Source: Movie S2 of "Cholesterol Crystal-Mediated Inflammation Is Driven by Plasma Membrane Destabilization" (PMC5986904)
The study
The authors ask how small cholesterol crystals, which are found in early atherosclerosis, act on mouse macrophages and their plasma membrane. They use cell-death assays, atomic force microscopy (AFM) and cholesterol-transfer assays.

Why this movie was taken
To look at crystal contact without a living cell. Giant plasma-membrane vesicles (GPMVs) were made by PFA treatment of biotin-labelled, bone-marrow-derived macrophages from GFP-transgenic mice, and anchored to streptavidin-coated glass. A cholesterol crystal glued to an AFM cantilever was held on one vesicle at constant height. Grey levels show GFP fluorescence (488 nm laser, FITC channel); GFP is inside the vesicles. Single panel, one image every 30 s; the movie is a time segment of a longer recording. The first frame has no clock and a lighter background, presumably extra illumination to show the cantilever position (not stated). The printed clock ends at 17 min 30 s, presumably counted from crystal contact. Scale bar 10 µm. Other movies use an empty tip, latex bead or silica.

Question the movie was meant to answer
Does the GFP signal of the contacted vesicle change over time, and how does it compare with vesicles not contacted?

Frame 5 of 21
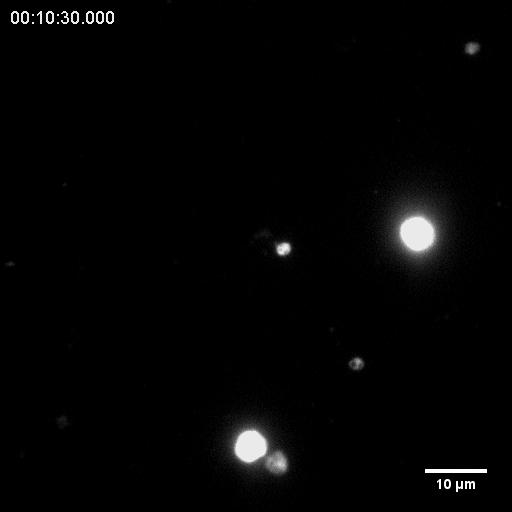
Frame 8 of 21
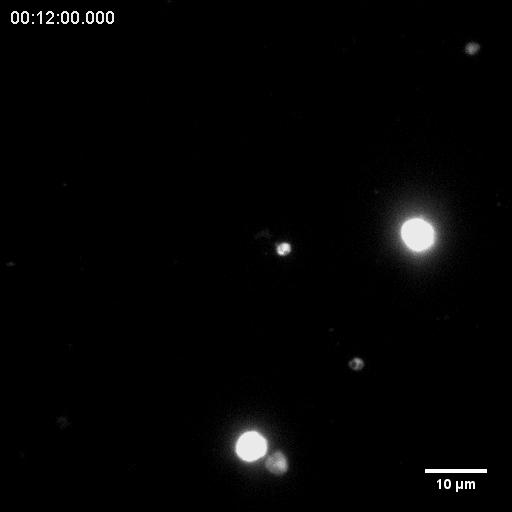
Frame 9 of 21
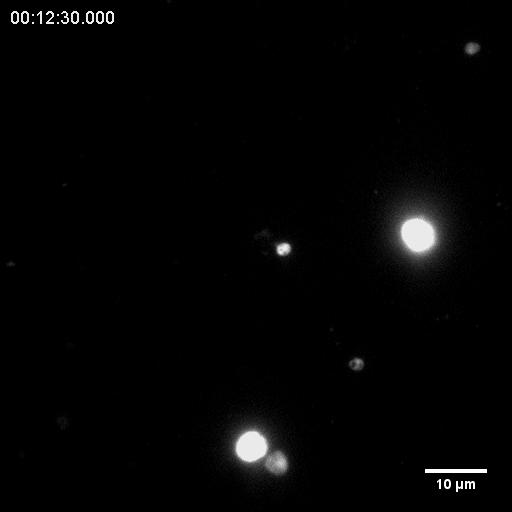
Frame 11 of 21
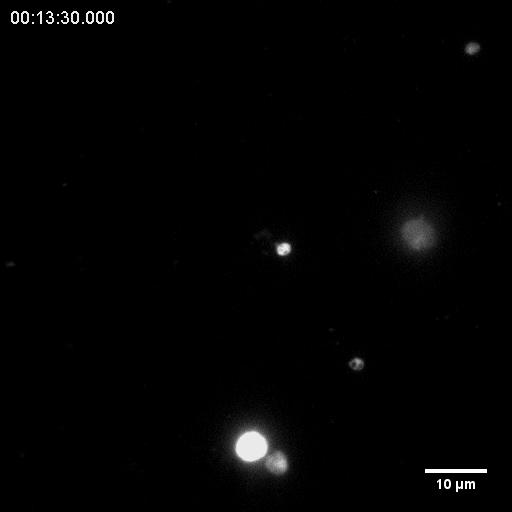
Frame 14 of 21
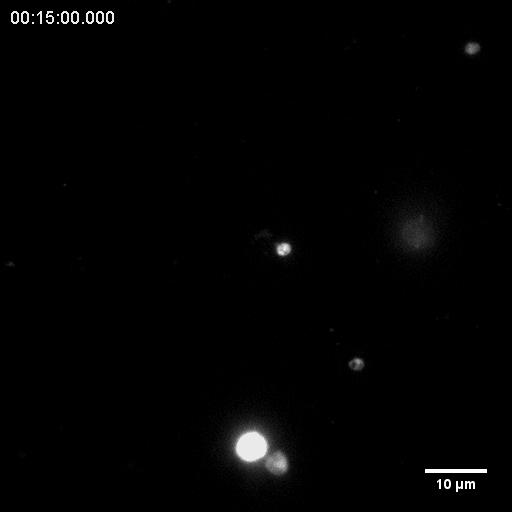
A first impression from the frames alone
The membrane under the crystal holds for minutes, then fails within one minute and stays open. Seen: the contacted vesicle is still saturated with GFP at 12 min 30 s, has fallen to about a third of full brightness or less at 13 min 30 s, and is clearly dimmer again at 14 min. The large control stays saturated and the clear small vesicles hardly change. Established: soluble GFP does not cross an intact bilayer, and it would leave a micrometre-sized vesicle within seconds through a broad tear. Inference: after a quiet period the bilayer opens at restricted pores and does not reseal promptly. This fits damage that builds to a threshold, for example membrane cholesterol load, a domain boundary, or tension under the crystal. Saturation before the drop means the quiet period could hide a slow leak, and the picture stamped 13 min only repeats the one before, so the onset is known only to within a minute.

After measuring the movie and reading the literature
Crystal-touched vesicle suddenly loses its green contents
One membrane bubble touched by a cholesterol crystal kept its green protein through the 3.5 minutes filmed beforehand and then lost most of it within about a minute, while five untouched bubbles in the same view did not; the authors already print this very event.

Untested first: neither the cause nor the size of the opening can be established here. The files have no force record, outside dye, fast imaging or second crystal-on-vesicle movie.

A vesicle pinched off from a macrophage carries soluble GFP that an intact membrane should retain. In Movie S2 the one contacted vesicle retains it from 9:00 to 12:30. Its core then falls from the display ceiling to 87 grey levels at 13:30 and 49 at 14:00. The image labelled 13:00 is a copy of 12:30, so onset is known only to a minute. None of five uncontacted vesicles does this: between 12:30 and 14:00 they keep 92-100 % of their displayed signal, against 19 % for the contacted one.

The first reader feared a slow leak hidden by saturation. The unsaturated glow around the vesicle is flat from 9:30 to 12:30 and then falls by three quarters. A sizeable leak in those three minutes is unlikely; smaller leaks and the unfilmed first nine minutes remain open.

The mechanism goes beyond the evidence. A restricted opening rests on one intermediate image and free GFP diffusion. An emptied vesicle would stay dark even if it resealed, so 'stays open' is shown only until about 14:00. A threshold cannot be read from one waiting time: lipid vesicles under constant tension also rupture suddenly after random waits.

The vesicle creeps about 0.3 µm before failing and its remnant lies back near the start, which suggests sideways loading. Against this, the empty-tip vesicle crept as far in 14 min, and further in two hours, without failing. The creep is therefore a side remark.

Among other movies, the one crystal-touched cell loses GFP within 1-2 min. The three control-tip vesicles, one per material, show no such loss. That supports a crystal effect but is a tiny sample. The authors' larger set does more: about seven crystal points in Figure 4K exceed every control point, while many others lie within the control range. Figure 4J shows gradual, partial, vertical and absent losses. Abrupt failure after a quiet period is one course, not the rule.

The paper prints this vesicle in Figure 4I and calls the event explosive, sudden and a rupture. The observation is real and already published; the threshold and pore claims are inference. A low score is right. Unsaturated fast imaging with force and waiting times from many vesicles would settle what remains.

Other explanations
Rivals 1 and 2 concern the trigger and are not exclusive of each other or of cholesterol loss.
1. Lateral drag by the tip as main trigger, about 20 %. Seen for: net creep about 0.3 µm in 3.5 min, then return of the remnant (1 vesicle). Seen against: the empty-tip vesicle S3 made an equal net creep in 14 min (1.84 px) and 4.33 px over 2 h without failing; S4 1.40 px and S5 0.52 px, no failure. S3 was slower, so rate is not excluded. The remnant may be a different structure at another height, so its return is weak evidence. Untested: force.
2. Random, memoryless rupture, about 40 %. For: lipid vesicles under constant tension burst after variable waits (PMC9040846). Against: nothing here. Untested: waiting-time distribution.
3. Slow leak hidden by clipping, about 5 % for 9:30-12:30. Against: flat glow. Untested before 9:00.
4. Lamp, focus, bleaching or display scaling, under 3 %. Against: 0 of 5 uncontacted vesicles drop.
5. Vesicle detached or lifted, about 5 %. Against: a remnant stays within about 2 px; height cannot be checked.
6. Spontaneous failure, about 5-8 %. Against: 0 of 5 neighbours and 0 of 3 control-tip vesicles; the sample is small.

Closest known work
PMC5986904 (source, passages and Fig. 4 opened): same vesicle and event, already called sudden rupture. Left as new: only the bound on a prior leak, a rough opening estimate and the tentative creep.
PMC9040846 (review, passages opened): nearest outside paper opened. Same: vesicles under constant tension stay intact, then rupture suddenly at different times. Differs: synthetic lipids and applied tension, no crystal, no plasma-membrane vesicles.
PMC5680215 (abstract opening only, not opened): GPMVs do not rupture easily on ordinary supports but do under compression at an air-water interface. A lead, not a test.

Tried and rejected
Slow leak hidden by clipping: not seen in the glow, 9:30-12:30. Lamp and bleaching: 0 of 5 uncontacted vesicles drop. Frame 1-to-2 jump of 7 px: rejected as drag, because illumination differs and S3 and S4 jump similarly. S4's last-frame dimming: shared by contacted (21 %) and control (18 %) vesicles and background, ratio fall only 4 %, so not rupture. S5's ratio fall of 18 % comes from fluctuation of the small control vesicle (15 %), the contacted one falling at most 6 %; S3's contacted vesicle falls at most 9 % between close frames. My earlier wording that most crystal-touched vesicles leaked gradually or hardly at all is withdrawn: the traces in 4J cannot be counted. Literature searches gave no closer paper.

